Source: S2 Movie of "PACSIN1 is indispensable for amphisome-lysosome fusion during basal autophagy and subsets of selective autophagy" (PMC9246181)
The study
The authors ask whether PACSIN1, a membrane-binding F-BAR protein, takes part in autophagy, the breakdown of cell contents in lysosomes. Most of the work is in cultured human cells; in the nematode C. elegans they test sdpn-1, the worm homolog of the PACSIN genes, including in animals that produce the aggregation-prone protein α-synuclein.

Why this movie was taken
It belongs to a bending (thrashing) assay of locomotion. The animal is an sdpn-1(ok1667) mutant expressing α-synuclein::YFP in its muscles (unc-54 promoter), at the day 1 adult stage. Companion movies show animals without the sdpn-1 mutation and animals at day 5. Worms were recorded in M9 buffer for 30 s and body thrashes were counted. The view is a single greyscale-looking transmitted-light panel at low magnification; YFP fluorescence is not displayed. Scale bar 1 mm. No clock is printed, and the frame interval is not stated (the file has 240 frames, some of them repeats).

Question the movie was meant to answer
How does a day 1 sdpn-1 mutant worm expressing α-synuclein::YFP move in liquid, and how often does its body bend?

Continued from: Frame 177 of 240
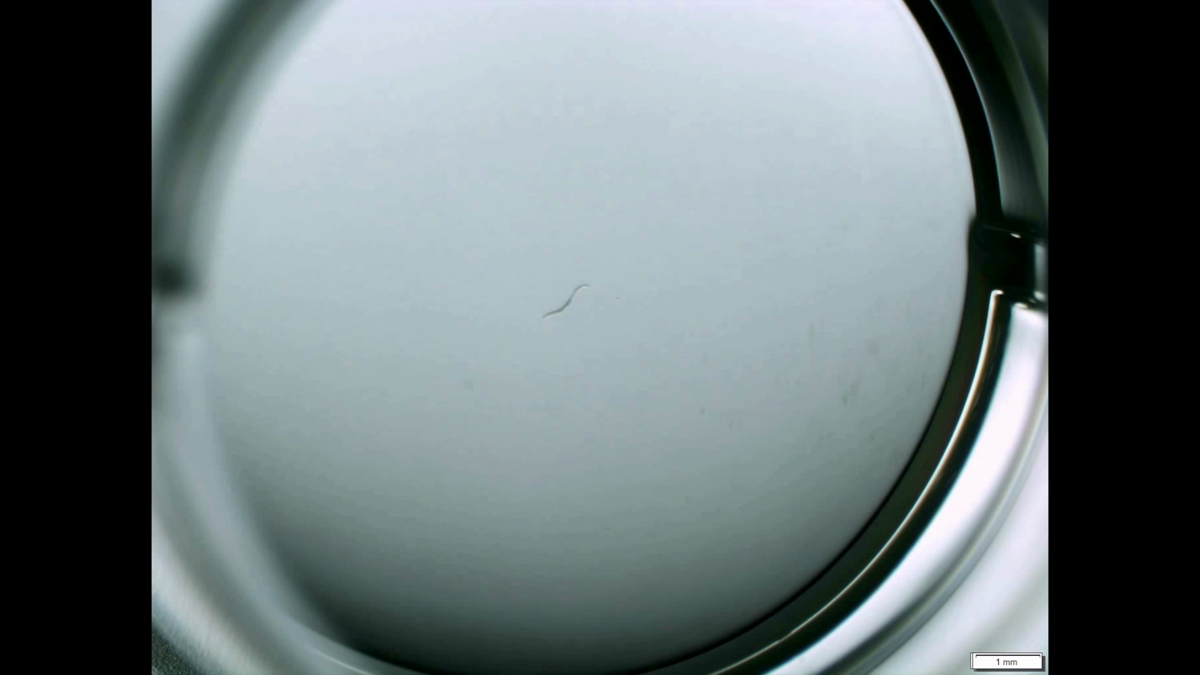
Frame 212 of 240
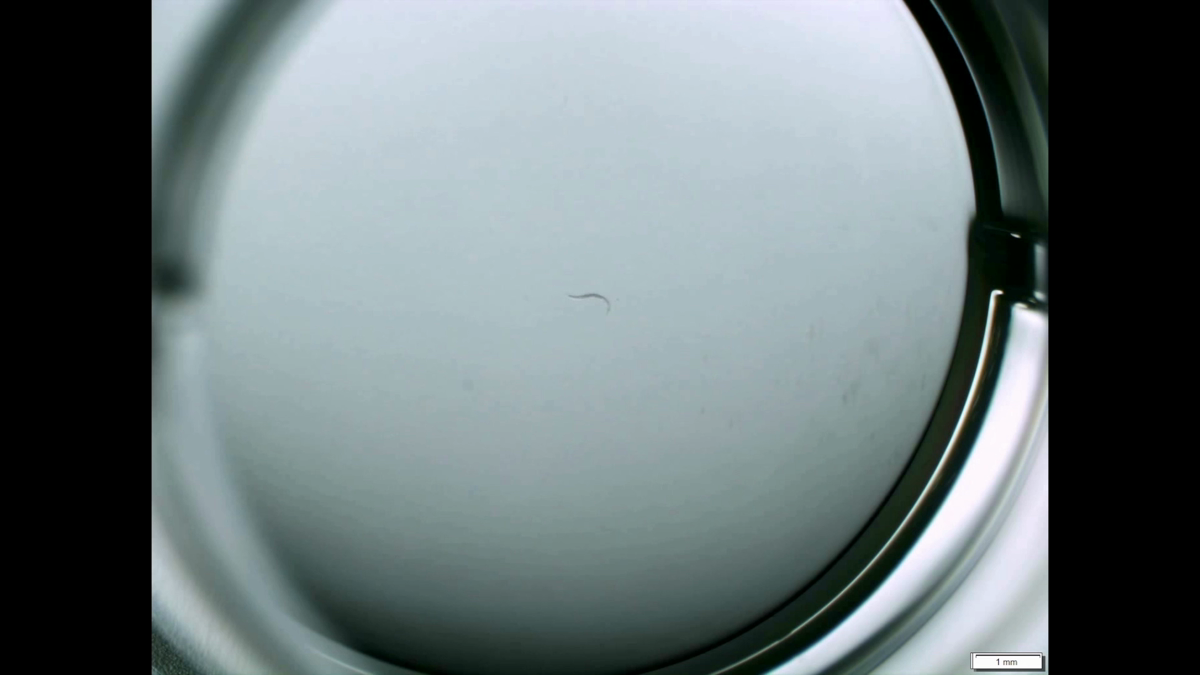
The worm is still swimming with an ordered wave and keeps curving gently to the same side after the ring. Between frames 200 and 203 a bend moves from the right end toward the left as the opposite bend forms behind it, and the sequence repeats from 209 to 212, so motor neurons are probably still recruiting the opposing muscle strips in turn from the right end. Both tips can be followed back, and this is the end that led at frame 177, the probable head. The body axis has rotated by roughly another 60° and the animal has moved nearly 0.4 mm toward that end, which fits forward swimming after a turn, though drift could contribute.

The bends are unequal on the two sides. Arches on the turning side are deep, as at frames 190 and 197, while the bends opposite to them are shallower. This bias fits the continuing curve of the path better than muscle weakness, because the other side bent strongly before the ring. Both turns and this drift of heading go the same way, so the animal is probably circling.

A half-cycle takes about three frames, no slower than before on the same assumed time base, so tempo shows no fatigue. The matching 205 and 207 fit the file's repeats, and any sdpn-1 effect needs the comparison animals.

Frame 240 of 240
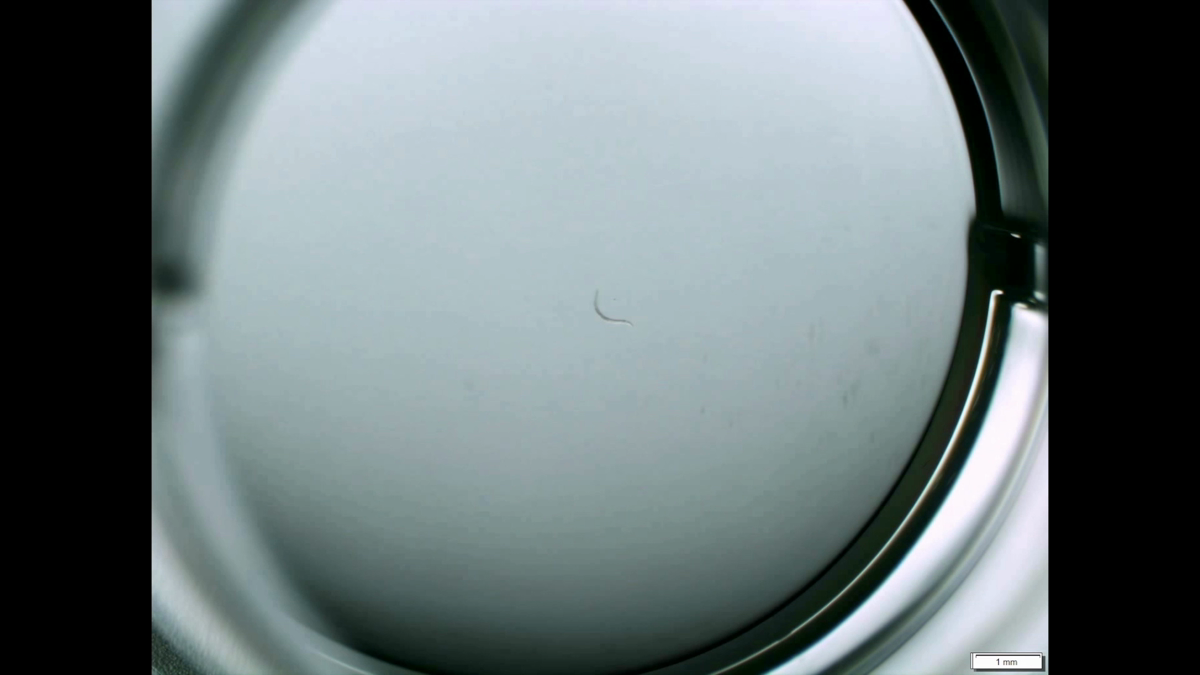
The worm is still swimming at the end of the recording, in an orderly wave. Between frames 231 and 235 a bend forms at the lower-right end, deepens through mid-body and passes toward the upper end, with an opposite hook following behind it. By 239 that opposite bend has moved up in turn, nearly completing a cycle. Motor neurons are probably still recruiting opposing muscle strips from that end. A further shift of about 0.2 mm toward it supports a head there in forward swimming, though drift could contribute.

The leading end now points to the lower right. It has swung through about 270 to 280° since the start, always in the same sense, so the animal has swum about three quarters of a circle. The two sides now bend to similar depth, close to right angles, and the steady one-sided bias after the ring has faded.

The cycle takes about seven frames, roughly one per second on the assumed time base, so no late slowing is visible. The half-cycle flip at frame 240 falls on the twelve-frame beat.

At day 1, then, α-synuclein and sdpn-1 loss leave both muscle sides alternating; a true thrash rate, or a subtle deficit, needs the original timing and the comparison animals.

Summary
The worm swims by contracting body-wall muscle on one side while the other relaxes, against an elastic, pressurised cuticle. In worms generally, cholinergic motor neurons excite one side, GABAergic neurons relax the other, and stretch feedback helps pass the bend along. Here α-synuclein-expressing muscles in an sdpn-1 mutant kept alternating throughout. Both tips can be followed through the movie, and every wave starts at the same end, very probably the head in forward swimming. That end first pointed to the lower left. Two deep same-sided bends (frames 55–71) turned it to the upper left, and the worm then swam straight that way until about frame 162. A nearly closed ring on the same side (165–168) turned it to the right, and it curved on toward the lower right by 240. The heading rotated by about 270–280° in one sense; net displacement was about 0.7 mm. Still runs and jumps recur every twelve frames, and companion recordings of both genotypes repeat essentially the same frames, so they come from the file and are not motor pauses.

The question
Partly answered. The day 1 mutant thrashes persistently, with strong bends to both sides and ordered waves along the body; frames 29–35, 137–143 and 231–239 show this best. It shows no paralysis, lasting one-sided weakness or fatigue. In visible steps the wave takes about seven frames per cycle, slowing to ten or more during turns. About 16 cycles are visible; if each of the 20 jumps hides about half a cycle, as the wave on either side suggests, the whole file holds about 26 cycles, or some 53 bends. If it spans 30 s, that is about 0.9 cycles per second, below the nearly two usually quoted for healthy young adults, but the time base is unknown. The companion day 1 animal with normal sdpn-1 advances its wave at almost the same pace per frame (about 47° against 49° of a cycle), so these two animals show no slowing from sdpn-1 loss at day 1. One animal per genotype cannot exclude a small effect, and α-synuclein itself has no control here. Nothing in the movie reports autophagy.

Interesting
1. The worm circled: both sharp turns and the later curving went the same way. I am confident of the rotation. Whether it is a ventral bias, a chance run of turns or a mutant trait is open; the companion day 1 animal also makes a ring-like bend, so coiling alone does not mark the mutation. Tracking heading in many animals, with the vulva visible to mark the ventral side, would decide.

2. The wave nearly stopped as the ring closed, then resumed at once. This looks like a steering command added to the swimming rhythm; in crawling worms, coils have been described as a head-curvature pulse added to the body wave (PMC5030097). The slowing is clear in frames 163–167, though part of the ring falls in a gap. Calcium imaging of head motor neurons at a steady frame rate would test it.

3. Bend depth varied with steering: deep on the turning side in frames 55–71, 165–168 and 187–198, and more even during straight swimming. This argues against progressive muscle weakness. Longer recordings with curvature measured on each side, in control, single and double genotypes, would show whether any one-sided bias comes with sdpn-1 loss.

